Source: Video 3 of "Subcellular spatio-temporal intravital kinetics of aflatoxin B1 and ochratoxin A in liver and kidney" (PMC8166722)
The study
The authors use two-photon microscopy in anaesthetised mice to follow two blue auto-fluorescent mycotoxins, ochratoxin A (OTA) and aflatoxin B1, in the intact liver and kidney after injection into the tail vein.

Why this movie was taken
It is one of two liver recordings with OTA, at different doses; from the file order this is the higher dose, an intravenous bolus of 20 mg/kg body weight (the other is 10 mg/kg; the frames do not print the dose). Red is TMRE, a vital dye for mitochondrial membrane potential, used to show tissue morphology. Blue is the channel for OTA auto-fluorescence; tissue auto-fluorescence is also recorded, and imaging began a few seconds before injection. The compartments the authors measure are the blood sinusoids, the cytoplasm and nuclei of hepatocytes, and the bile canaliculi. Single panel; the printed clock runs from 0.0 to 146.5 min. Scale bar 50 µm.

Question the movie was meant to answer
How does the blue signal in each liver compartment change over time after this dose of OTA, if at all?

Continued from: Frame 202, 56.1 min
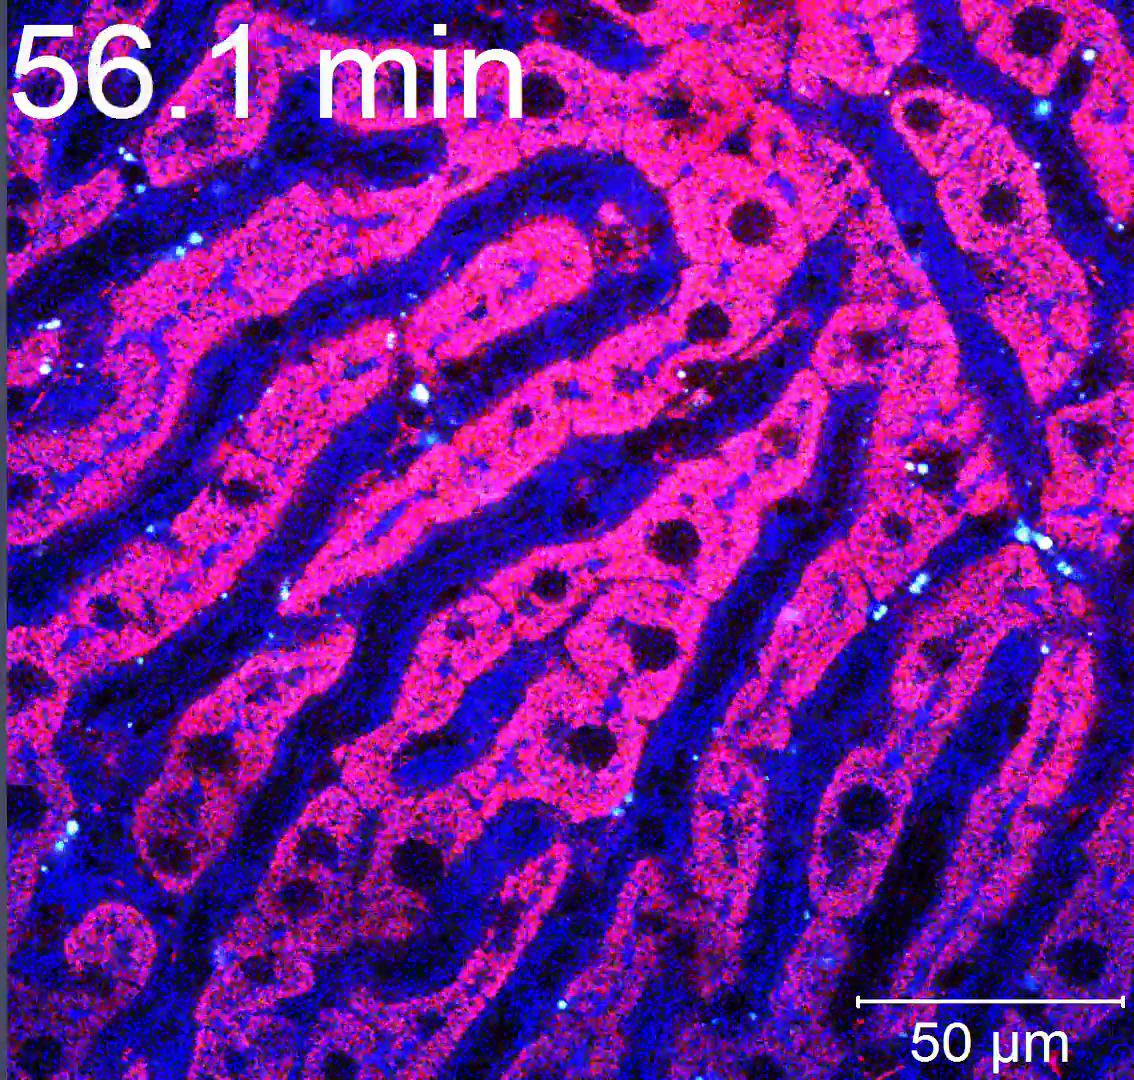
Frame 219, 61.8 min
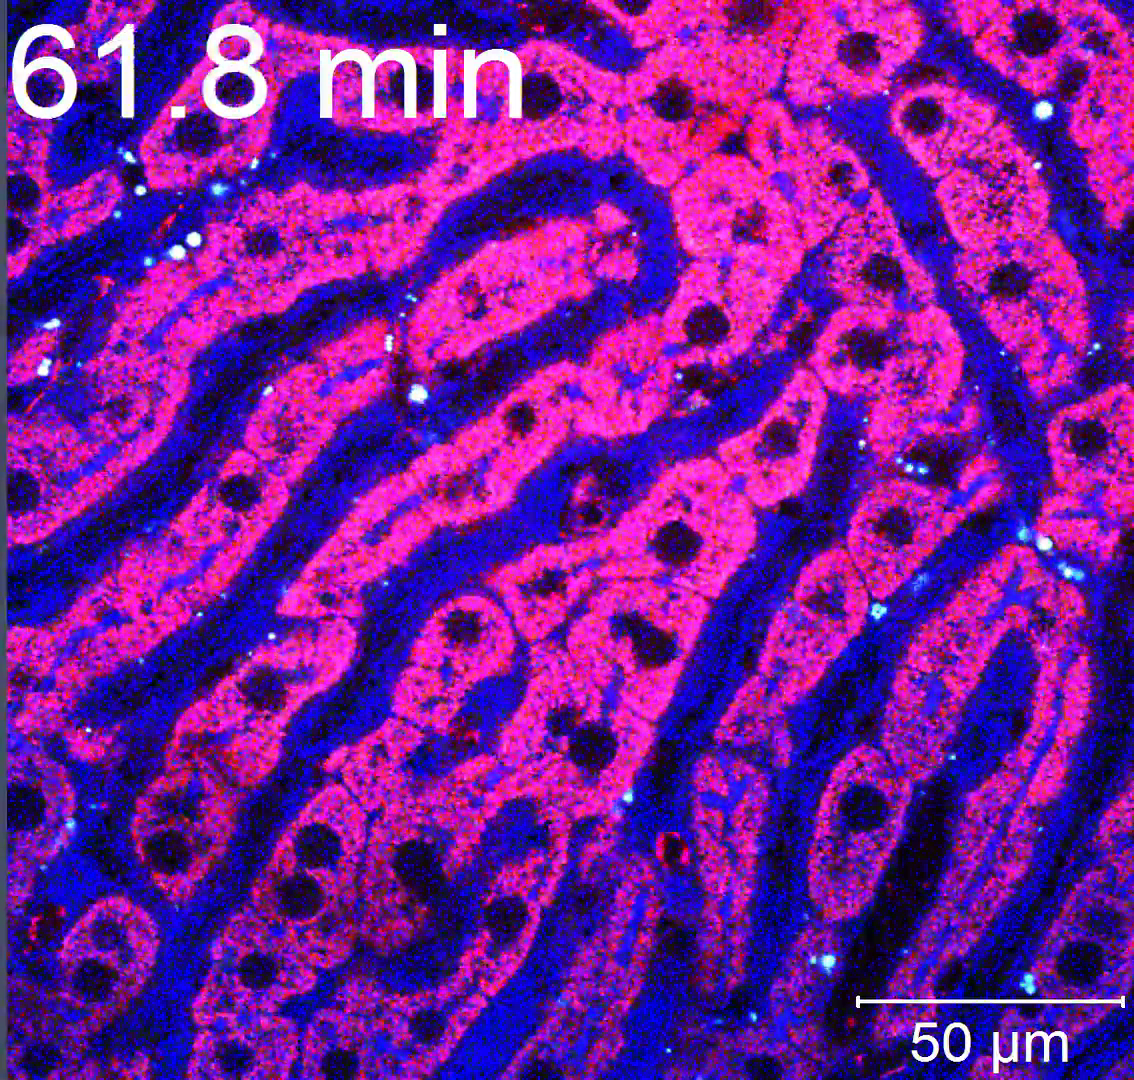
OTA remains in its slow phase, with loaded sinusoidal plasma, no clear gain or loss in hepatocyte cytoplasm, and canaliculi still brighter than the cytoplasm. In the central sinusoid, the dark round body stays against its wall throughout and shows a clearer TMRE-positive cap and rim by 61.8 min as focus improves. It is the cell that was already there beside the ring-shaped one, and that other cell has not come back, so one cell is resident or firmly adherent while its neighbour left. OTA-bearing plasma still passes around it. Another ringed TMRE-positive cell appears in a lower-right sinusoid at 61.8 min.

The nearly black lower-right zone lengthens again, to more than half of the stretch, yet OTA fills the same channel just above it. A local, slow-moving pack of red cells would explain that better than falling plasma OTA.

Many nuclei sharpen together by 61.8 min, including the binucleate pair, so the crisper canaliculi reflect focus rather than new export. The newly sharp nuclei remain well below the cytoplasm, and hepatocytes retain TMRE.

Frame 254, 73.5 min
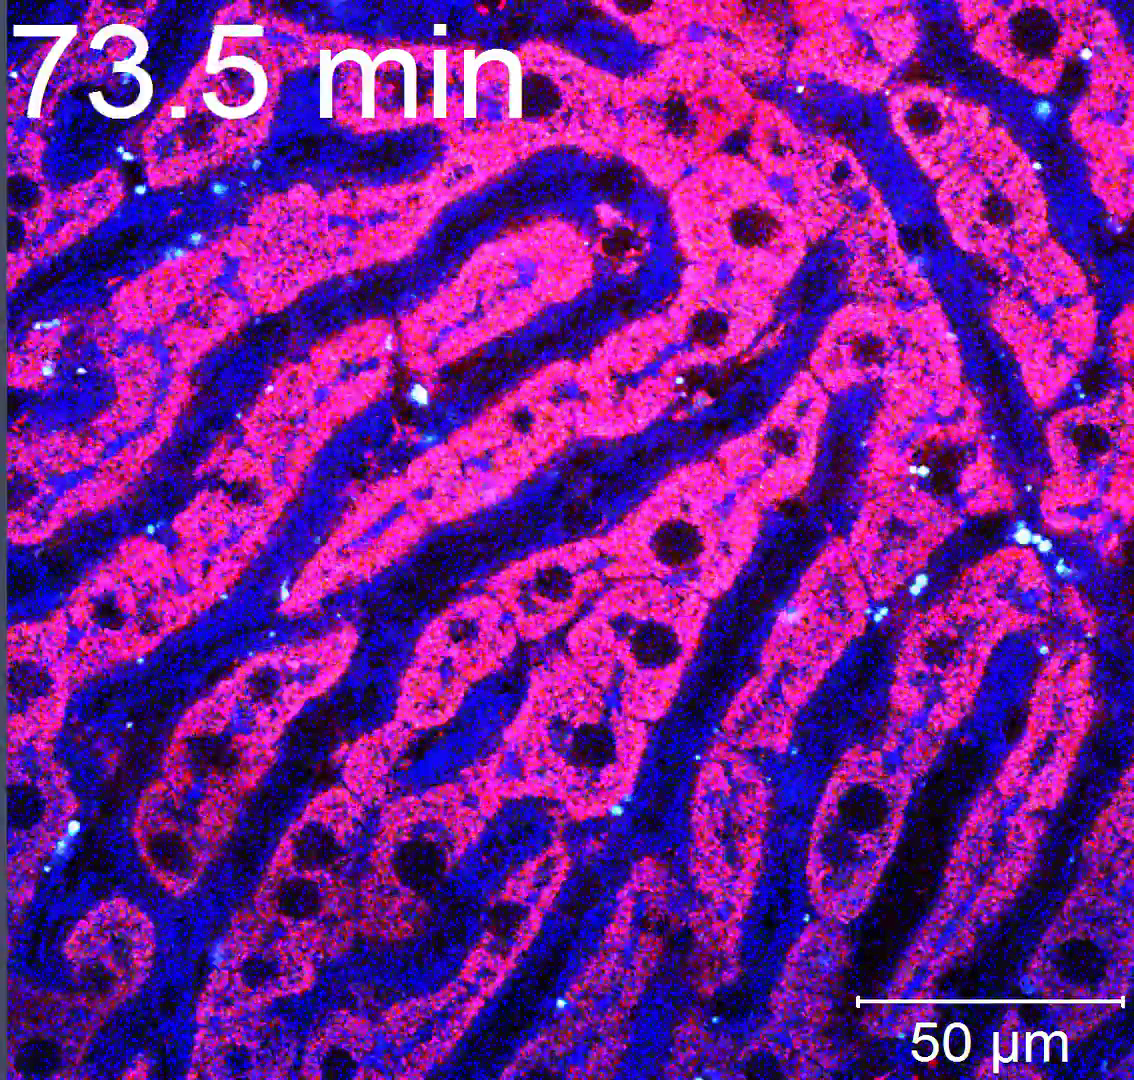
OTA remains in its slow phase: sinusoidal plasma stays loaded, hepatocyte cytoplasm shows no clear gain, and nuclei stay well below it. The long central sinusoid alternates between evenly filled and dark-cored, darkening around 69.5 min, refilling by 71.5 min and darkening again at 73.5 min, as expected if passing red cells displace OTA-bearing plasma. The nearly black lower-right stretch persists, even at a new depth, while OTA still fills the channel above it.

The tissue plane is nearly constant until 71.5 min, then shifts by 73.5 min, and many nuclei shrink or vanish together. The shift exposes an OTA-filled link between two left-central sinusoids, where hepatocytes had nearly met; this is probably an existing anastomosis, not a new opening. It also brings back the dark, nucleus-like centre of the TMRE-rimmed cell at the upper hairpin bend. That cell has held this site since before OTA arrived, so it is probably a resident Kupffer cell. The central sinusoid's dark body, still clear at 71.5 min, becomes faint. Canaliculi fade in some plates and show in others, so they give no evidence of altered export.

TMRE is broadly retained. The separate auto-fluorescence of hepatocyte cytoplasm keeps creeping up and is now about twice its starting level.

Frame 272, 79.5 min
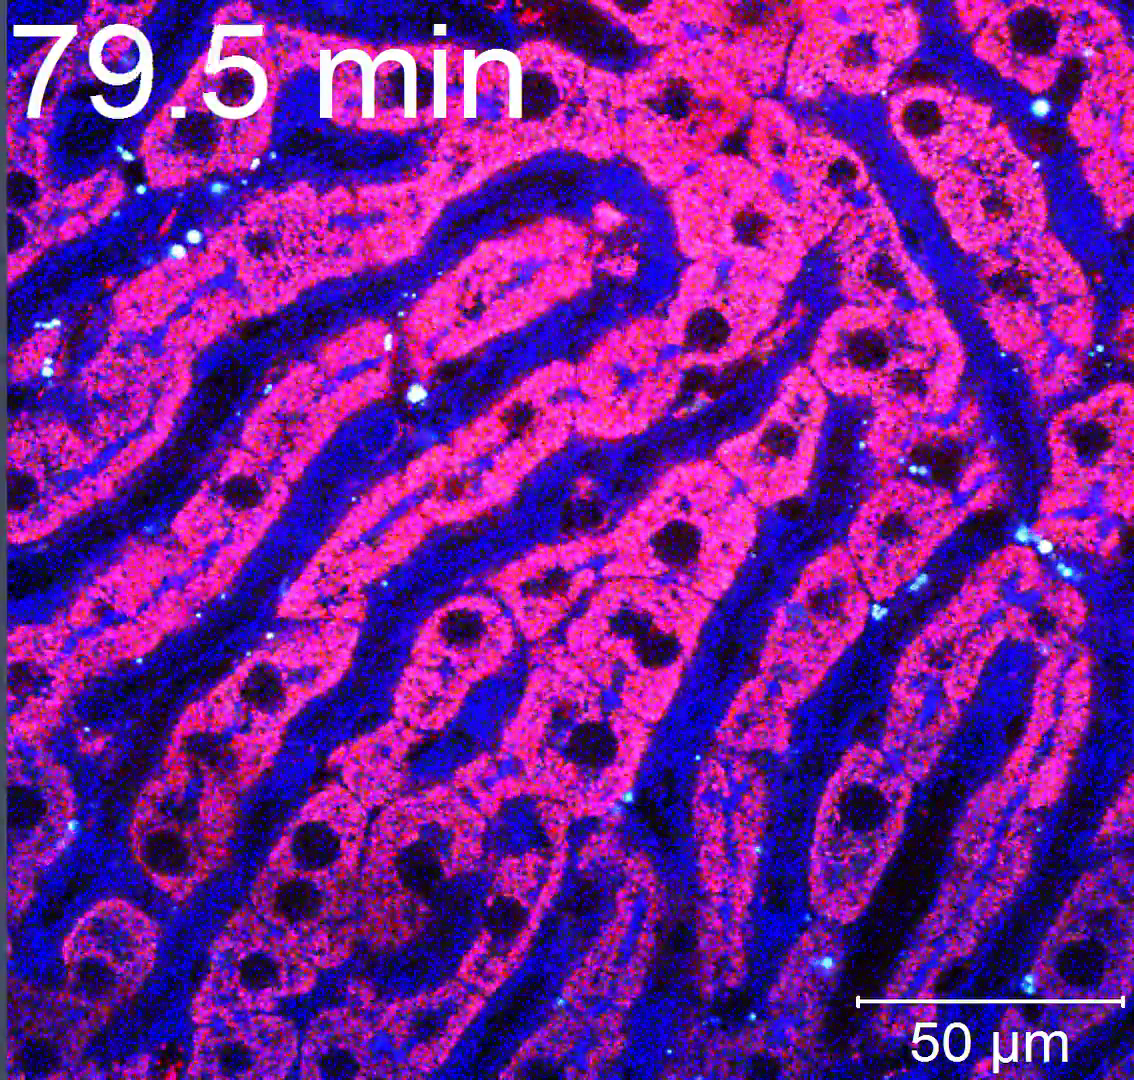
OTA remains in its slow phase: the sinusoids are still loaded, hepatocyte cytoplasm shows no clear gain or loss, and nuclei stay dark. The long central sinusoid is more evenly filled at 79.5 than at 73.5 min, while a left-hand channel darkens at 74.5 min and then partly refills. Those local, out-of-step changes fit passing red cells better than OTA clearance. The lower-right stretch remains nearly black.

The tissue drifts back toward its earlier depth. Nuclei enlarge together, a central pair of touching nuclei returns, and the OTA-filled link between left-central sinusoids narrows to a thin border, supporting an anastomosis slipping out of plane. The central sinusoid's body is back by about 74.5 min, so it had been hidden rather than detached, as expected of an adherent or resident cell. The hairpin cell stays put but loses its dark centre, probably because it is cut at another level.

Presumed canaliculi sharpen along some plates with this refocusing, so they show no convincing rise in export. Hepatocytes retain TMRE.

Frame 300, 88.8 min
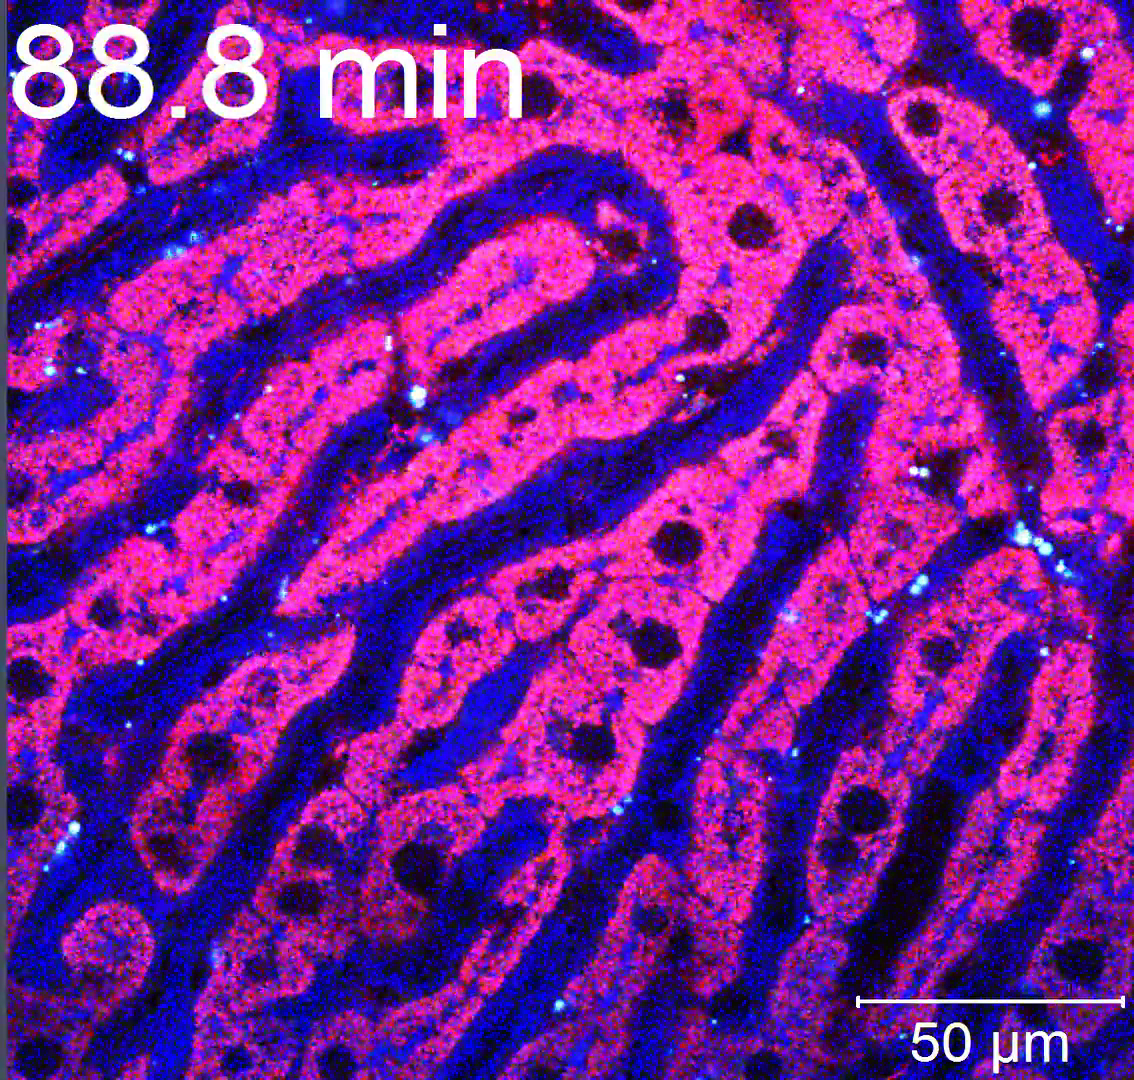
OTA remains in its slow phase: sinusoidal plasma stays loaded and hepatocyte cytoplasm shows no clear gain or loss. A left-hand sinusoid fills brightly and almost evenly by 81.1 min, then regains a dark core by 84.1 min, so plasma-rich and red-cell-rich blood probably alternate there. TMRE-positive flecks in the neighbouring channel at 84.1 min are largely gone by 85.8 min, as expected of passing platelets or leukocytes. The lower-right stretch stays nearly black, with OTA-filled plasma just upstream or downstream of it.

The tissue plane is nearly steady until 87.1 min, then shifts by 88.8 min. The touching central nuclei become one profile and the OTA-filled link between left-central sinusoids reappears, strengthening the case for a permanent anastomosis. The central sinusoid's adherent body leaves view in the same step, so it need not have detached. The hairpin cell's dark centre returns gradually from about 84–87 min, before the main shift, so small movements of that cell may contribute.

Presumed canaliculi break into shorter pieces with this shift, which does not show OTA leaving bile. Newly exposed nuclei remain dark, and TMRE is retained.

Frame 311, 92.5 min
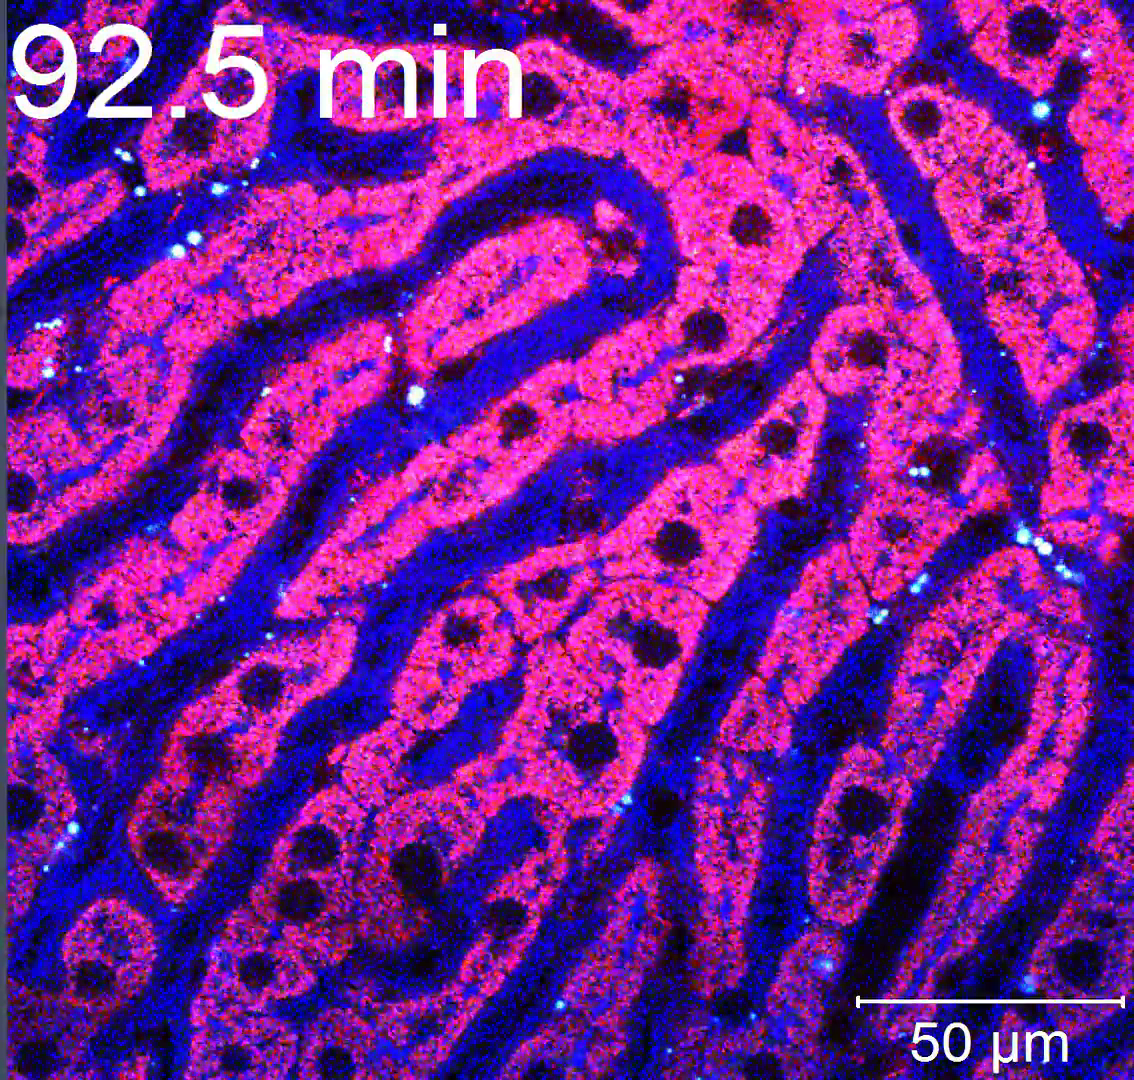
OTA remains in its slow phase, with loaded plasma, no clear gain or loss in hepatocyte cytoplasm, and dark nuclei. Blood flow supplies most of the change. The hairpin's lower limb goes from dark-cored to almost evenly filled by about 90.5 min and stays so, while its upper limb keeps or widens its dark core. Because two limbs of one channel differ, red cells probably distribute unevenly along it; plasma OTA need not have changed. The lower-right stretch stays nearly black.

TMRE-positive streaks and a small cluster cross the central sinusoid at 89.5 min and are mostly gone by 90.1 min, as expected of platelets or leukocytes in flow. The hairpin cell holds its place, so it is adherent or resident.

Focus wavers, then shifts by 92.5 min. The hairpin's lower limb now joins the left-central sinusoid, probably a connection already there, while the anastomosis beyond narrows again. A faint TMRE-marked body reappears in the central sinusoid, consistent with the adherent cell. Presumed canaliculi show no convincing gain, and TMRE is retained.

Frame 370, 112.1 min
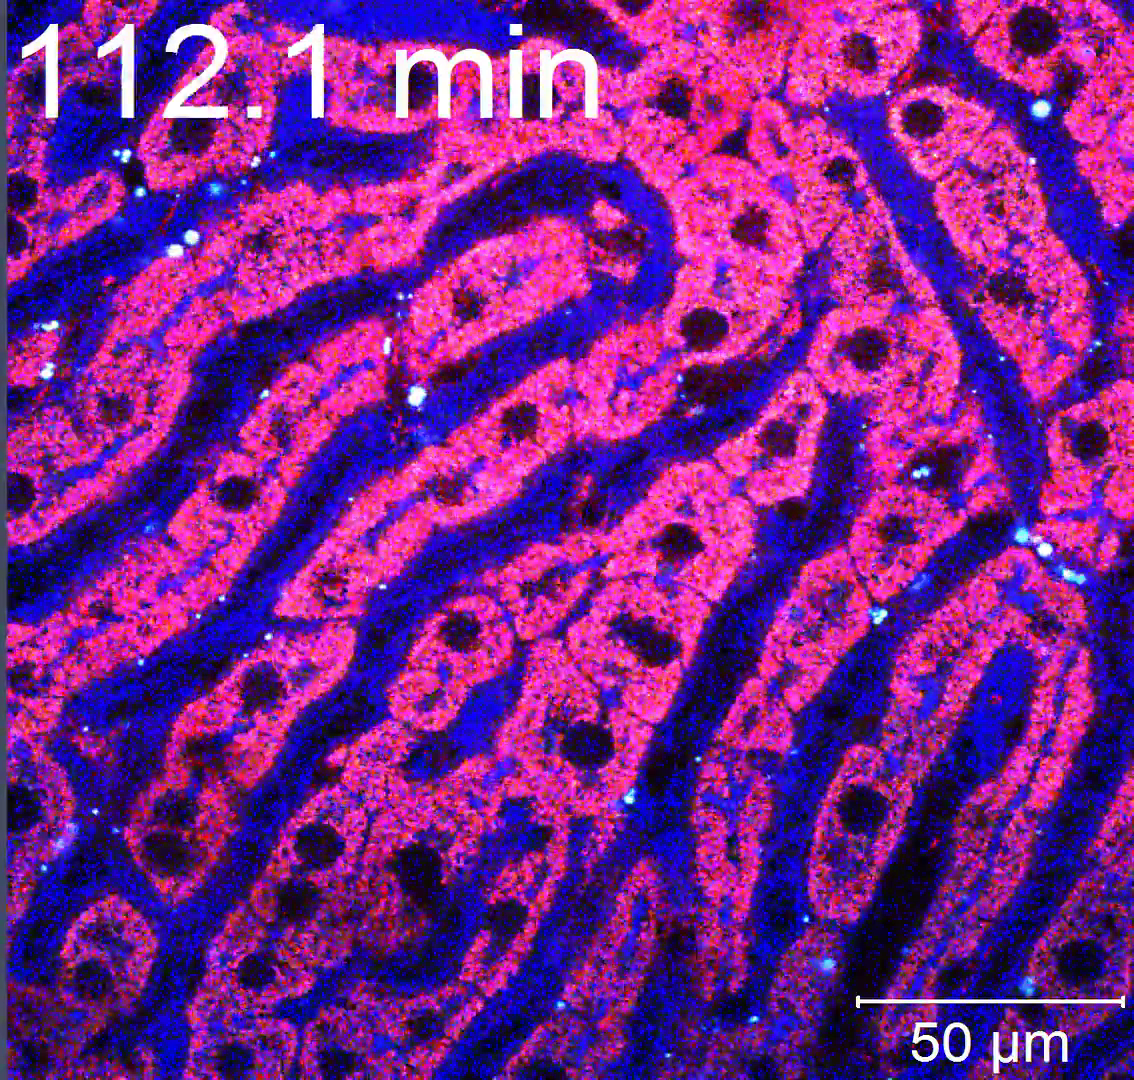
Hepatocytes are slowly losing OTA-channel signal while blood is not. Cytoplasm, level until about 50 min, falls visibly over these twenty minutes and by 112.1 min has given up roughly a quarter to a third of its early gain; the nuclei decline with it. Plasma holds its level, so OTA probably leaves cells faster than it enters, with canaliculi still brighter than the cytoplasm as one exit. Falling NAD(P)H or bleaching could contribute, although hepatocytes imaged for two hours after the lower dose hold a flat signal. Meanwhile the separate cytoplasmic auto-fluorescence has risen almost threefold.

A TMRE-positive cell, probably a leukocyte, crawls along the hairpin. It appears just below the bend's resident cell by 95.8 min, moves about 16 µm down the lower limb at about 4 µm/min, pauses from about 99 to 102 min, backs up some 10 µm by 103.1 min, then runs down the limb at about 11 µm/min and passes on by 105.8 min. Views 20 seconds apart link it as one cell. OTA signal downstream of it dips around 99 min and recovers, perhaps because it briefly slowed plasma.

The central sinusoid's body and the nearly black lower-right stretch persist. TMRE is retained.

